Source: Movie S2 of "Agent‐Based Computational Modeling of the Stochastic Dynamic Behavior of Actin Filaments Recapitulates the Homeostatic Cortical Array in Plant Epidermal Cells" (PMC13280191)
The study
The authors build an agent-based computer model of single actin filaments in the cortex of plant epidermal cells and compare it with measurements from live Arabidopsis cells. The live image data come from an earlier study by the same group (Xu et al. 2024).

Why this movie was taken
It is one of a set of short live-cell examples illustrating the behaviour of individual filaments that the model has to reproduce. It shows a small region of the cortex of a dark-grown Arabidopsis hypocotyl epidermal cell expressing GFP-fABD2, which labels actin filaments (white on dark). No drug or mutation is stated for this clip. The array contains single filaments and bundles, which the authors tell apart partly by fluorescence intensity. Variable-angle epifluorescence microscopy, single panel, one frame per second, 29 frames; the printed clock runs from 57 to 85 s. Scale bar 2 µm.

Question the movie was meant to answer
How do individual actin filaments in this region of the cortex change, if at all, from second to second, and where?

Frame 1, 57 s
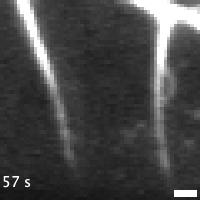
The cortex of this hypocotyl epidermal cell is a thin layer of cytoplasm under the plasma membrane, where actin filaments and bundles support vesicle delivery and organelle traffic during cell elongation. GFP-fABD2 binds along filament sides, so its signal reports roughly how much actin lies at each point, but not filament polarity or nucleators. In earlier work on these cells, new filaments arose from filament sides, from old ends or with no visible parent, grew at around 2 µm/s, and were dismantled within tens of seconds, largely by severing; others were zippered into bundles, which last longer. The clip asks which of these events individual filaments undergo here, and where.

At 57 s the region is sparse and dominated by bundles. A heavy bundle meets a long side arm at a junction, and a second long cable runs obliquely across from it. Both long elements dim away from their bright ends, probably because fewer filaments continue there, although they could also dip out of the shallow illumination. A faint strand bows off the side arm and seems to rejoin it, perhaps a single filament partly unbundled. The roughly 8 µm of cortex between the two cables holds only weak, short patches and no clear filament, so any new one should stand out.

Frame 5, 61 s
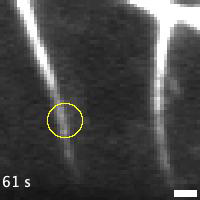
The bundle framework holds steady over these four seconds: both long cables keep their course and their junction, as expected if crosslinked filaments share the load and losing or adding one changes little. The authors' circle now marks the thin, dim stretch of the oblique cable, where few filaments probably remain and a change in one would be easiest to detect. The cable keeps its signal along this stretch, and I see neither a clear break nor a distinct daughter filament there yet. Faint signal on the cable's flank, within the marked stretch, strengthens from 57 s into a short stub at 60 s. It could be the first trace of a filament leaving the side, but it stays close to background, and equally weak patches come and go elsewhere in this region, so it is not yet evidence of nucleation.

The strand beside the side arm now appears as a short, separate patch after changing shape every second, which weakens my reading of an unbundled filament; a short filament or a drifting, weakly labelled body is also possible. The patches between the cables have faded without forming a filament.

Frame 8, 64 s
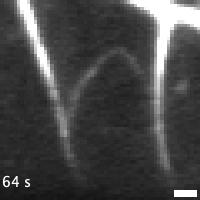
A filament has emerged from the flank of the oblique cable at the circled spot and is elongating rapidly into the empty cortex. No clear filament was there at 61 s; a faint strand about 5 µm long stands out at 62 s, reaching about 8 µm and 9-10 µm in the next two seconds. Its base and proximal course stay nearly fixed while the far end advances, favouring growth at that end over a filament swinging out of the cable. The cable continues past the site, so this looks like a side origin, perhaps from Arp2/3 or a side-bound formin such as AtFH1, which can nucleate from filament sides (PMC3426786); the label cannot tell which. The advance of roughly 2-3 µm/s after 62 s is somewhat above the mean of 1.7 µm/s reported for these cells (PMC3426786) and fits profilin-actin feeding a growing barbed end. The abrupt first appearance is faster still and may include existing filament entering focus.

The far, youngest half is dimmer than the half near the base. GFP-fABD2 may still be binding there, or that part may lie deeper in the cytoplasm. By 64 s it has bent toward the side arm without clearly touching it, so it is probably weakly anchored and pushed by growth or streaming.

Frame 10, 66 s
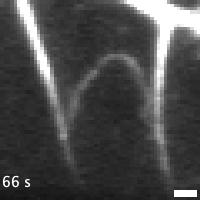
The new filament keeps elongating and now runs down to the side arm. Its far end was free at 64 s; by 65 s faint signal appears farther along the arm's flank, and by 66 s a broad, dim continuation lies against the arm and seems to merge with it. That adds roughly 4 µm, most of it within the first second, so part of this stretch may already have existed outside the shallow illumination. The end is hard to place beside the brighter bundle, and the blur probably means this distal stretch is moving or slightly out of focus.

The base still sits on the oblique cable while the arch becomes rounder. The far half has about doubled in signal since 63-64 s and now matches or exceeds the part near the base, as expected if GFP-fABD2 fills in on young filament or that part settles against the membrane; a second filament growing alongside is less likely but possible. The arch's lower position at 66 s is not its own movement, because the bundles and their junction shift with it. A bend about 2 µm in radius is tight for actin, whose persistence length in vitro is about 10 µm or more, so growth against resistance, streaming or myosin probably holds it curved. Contact could let a crosslinker such as villin or fimbrin begin zippering, but overlap in projection would look the same.

The separate patch beyond the side arm has nearly vanished, so it was short-lived here, either disassembled or out of focus.

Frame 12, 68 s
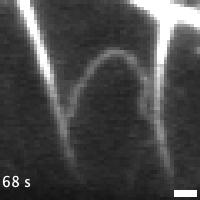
The new filament has stopped extending visibly and is settling into a bridge between the two cables. Its arch stays continuous, with no gap to suggest severing, and its base holds on the oblique cable. The crown, two to three times brighter than when the filament first reached it, is no longer fainter than the limb near the base, so the label has now filled in along the young half. Its height is what it was at 64-65 s.

The change is at the far end. The blur beside the side arm becomes patchy at 67 s, and by 68 s it forms a short strand running about 1 µm off the arm before angling in to meet it lower down. Probably the distal stretch touches the arm there but is not zippered along its length; slack from continued growth, or streaming, could bow it out. Overlap without attachment remains possible. The arm just below this meeting point has been about a quarter brighter since 64-66 s. Some of the new filament may therefore already lie along it, hidden against the bundle, so I cannot say where the tip is or that it has been capped.

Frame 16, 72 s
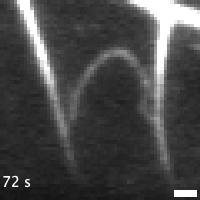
The new filament is in a pause: for four more seconds it neither visibly lengthens, breaks nor zippers into a bundle. Its arch keeps nearly the same height and span, and brighter spots shift along it from second to second without leaving a lasting gap, so I read them as flicker rather than severing. About ten seconds after it appeared, it is still intact, which is compatible with the tens-of-seconds lifetimes reported in these cells.

Beside the side arm, the distal stretch keeps changing between a diffuse patch and a short strand but still rejoins the arm lower down. It is probably loosely held there, with thermal motion or streaming moving the slack; stable crosslinking along its length would be expected to draw it flush.

The base may be starting to change. At 72 s the lower limb is steeper and a few tenths of a micrometre farther from the oblique cable, meeting it lower down, if at all. This could be early detachment or bending near the origin, but one frame cannot decide.

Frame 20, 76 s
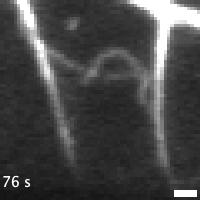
The new filament's pause ends in an abrupt break. Its base came loose first: at 73-74 s the lower limb stands clear of the oblique cable by a few tenths of a micrometre, as at 72 s. The arch is continuous through 74 s, but by 75 s some 3-4 µm of its proximal limb has gone and the arch ends freely between the cables. Losing that length within a second is far too fast for subunits leaving an end, so severing is likely, perhaps by ADF/cofilin or tension. A short stub remains beside the oblique cable near the old base at 75 s. By 76 s it is no longer separate, and the cable just there is about a quarter brighter than before, so at least part of the cut limb has probably fallen back onto it.

Also by 75 s, a strand of 3-4 µm links a higher point on the oblique cable to just above the cut end. It could be a new side-born filament, hinted at by a faint smudge at 74 s, a filament peeling off the cable, or the severed limb swung upward. At 76 s a faint line beneath the arch continues it almost to the side arm, which favours a separate filament.

On the side arm, the lowest part of the first filament's distal stretch draws in by about 0.7 µm of its length while the arm there brightens. This is what early zippering would produce, though close overlap would look alike.

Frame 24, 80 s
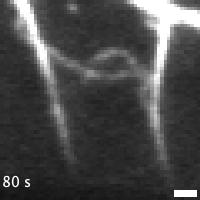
A second filament now bridges the two cables. The strand that appeared higher on the oblique cable at 75 s runs on beneath the arch, faint at 76 s, clearer at 77 s and continuous to the side arm by 78 s, over 9 µm in all. That exceeds the 3-4 µm limb the first filament lost, and the lower cable stays brighter until about 78 s, as if holding that limb, so a swung-up fragment alone cannot account for it. A new side-born filament probably does. Its visible end advanced by about 4 µm between 75 and 76 s, faster than the mean of 1.7 µm/s reported here (PMC3426786), so some of it may have entered focus ready-made. The cable between the two origins dims by about a fifth at 77-80 s, so peeling of a filament from the cable is also possible.

The severed filament still crosses it with a short tail at 78 s, but by 80 s the tail has faded. This could be end loss, another small severing or overlap with the new strand. The arch therefore persists at least five seconds after the cut.

The lowest part of its distal stretch stays flush with the side arm, which is about 40% brighter there than at 68-72 s, while just below the contact the arm is unchanged. The arm bows 0.2-0.3 µm toward it at 79-80 s. Zippering is therefore likely here, with a loop still open above.

A small swelling also grows on the far flank of the oblique cable, near the second filament's origin; it could be a loop of filament or a labelled organelle.

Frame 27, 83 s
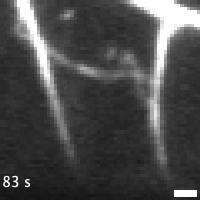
The first filament is now being dismantled piece by piece, while the second stays whole. At 81 s the first filament's arch is continuous and its cut limb reaches the second filament. By 82 s roughly 1.5 µm of that limb has gone, leaving the arch to end at its crown. By 83 s the crown itself is interrupted, with a small separate fragment beside a shortened stub that still runs to the side arm. This break favours repeated severing over steady end loss; cofilin-type severing is plausible, since ageing filament is a good substrate, but no severing protein is labelled. Focus loss could exaggerate the gap. About 21 s after appearing, the filament fits the reported lifetimes of mostly under 30 s (PMC3426786).

The second filament keeps both ends and its course. It brightens at 82-83 s just where the lost limb had met it, so part of that limb may have been laid onto it instead of being dissolved.

The distal stretch still stands off the side arm at 83 s, but only in its upper part. Lower down it has merged with the arm, which continues to brighten there, so zippering probably persists and may be creeping upward. The swelling on the oblique cable's far flank also persists.

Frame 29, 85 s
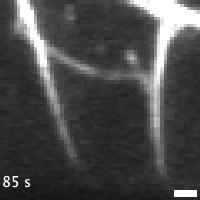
The first filament's arch is now almost completely dismantled, about 23 s after it appeared. The separate crown fragment fades to a trace by 84-85 s, either depolymerised or drifted out of the shallow illumination. The stub shrinks to a compact spot about 1 µm across, with only a faint link down to the second filament. The spot is brighter than the arch was, so it is either a curled-up remnant or a labelled body.

The stretch that stood off the side arm at 83 s is gone by 84 s, leaving a short flare where the second filament meets the arm. The arm has brightened where that stretch lay, so it has probably zippered on. The meeting point has moved up the arm by about 1.7 µm since 68-71 s, much of it after the crown broke, which may have released the slack. Bundles in plant cells are thought to form by such 'catch and zipper' contacts (PMC3426786), but the crosslinker is not labelled.

The second filament still spans both cables 10 s after it appeared. Its half nearest the oblique cable is now about 1.7 times as bright as the far half, so it probably holds a second filament there, either a new one growing along it or a captured piece of the first. Both bundles have kept their main course. Single filaments were thus born from a side, grew fast, paused and were probably severed repeatedly, while other lengths were apparently captured by neighbours.

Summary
In this cortex, long-lived actin bundles form a stable framework, while single filaments are built, dismantled and probably captured between them within seconds. From 57 to 61 s, the space between an oblique cable and the side arm of a heavy bundle held no clear filament. At 62 s, a filament stood out on the cable's flank. It elongated at roughly 2-3 µm/s to nearly 10 µm by 64 s, arched over, and reached the side arm by about 65-66 s. Its young half, dim at first, brightened two- to threefold by 67-68 s. It then paused, with no break or clear net growth, until 74 s, although its base stood off the cable from 72 s.

By 75 s, it had lost 3-4 µm of the limb near its origin, too abruptly for subunits leaving an end, so severing is likely; part of that limb seems to have lain on the cable for about four seconds. A second strand, seen by 75 s higher on the same cable, bridged to the side arm by 78 s. The first filament broke up further at 82-83 s and its arch was reduced to a compact spot by 85 s, about 23 s after it appeared. Its distal stretch merged with the side arm from below upward between 73 and 84 s. The second filament and both bundles remained.

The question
The movie answers it partly. Where and when filaments change is clear. One arises from the flank of a bundle (62-64 s), grows at its far end, pauses (68-74 s), then breaks near its base (75 s) and at its crown (82-83 s). A second probably arises from the same bundle about 6 µm from the first origin (75-78 s), although peeling from the cable or the swung-up limb may have contributed. The bundles keep their course but are not inert: the side arm brightens where it meets the first filament, and the oblique cable dims briefly between the two origins and gains a small swelling on its far flank.

The mechanisms remain inferred. The label shows neither nucleators, severing proteins nor crosslinkers, and not polarity; filaments can leave focus. Zippering onto the side arm is likely, because signal moves from beside the arm onto it, but close overlap cannot be excluded. Two filaments cannot give rates for the whole array.

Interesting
First, the crown break at 82-83 s fell on the most sharply bent part of the arch. Cofilin severs bent filament regions more efficiently (PMC10111394). The first break fits less well: the surviving end lay on the straightest part of the limb, although a gentler bend was within the lost stretch. Confidence is low, with one filament. Mapping curvature against break sites in many filaments, in wild type and *adf* mutants, would test this.

Second, the second strand appeared within about a second of the first break, on the same cable. Severing might release subunits or a usable end nearby, but regrowth straight after severing is reported to be rare in plant cells (PMC3426786), so the timing may be chance. Confidence is low. Comparing new-origin rates after breaks with randomised times, and repeating this with reduced severing or Arp2/3 or formin inhibition, would help.

Third, pieces of a dying filament may be recycled into neighbours. The distal stretch appears to zipper onto the side arm in two steps, about 1.7 µm in all, one around the loosening and break near its base (73-75 s) and one after the crown broke (83-84 s); by 84-85 s the second filament's near half is about 1.7 times as bright as its far half. Breaking may free slack that crosslinkers then capture. Confidence is moderate for merging with the arm and low for the link to severing. Dual imaging with labelled villin or fimbrin, and tracking arm intensity along the contact before and after breaks, would test it.

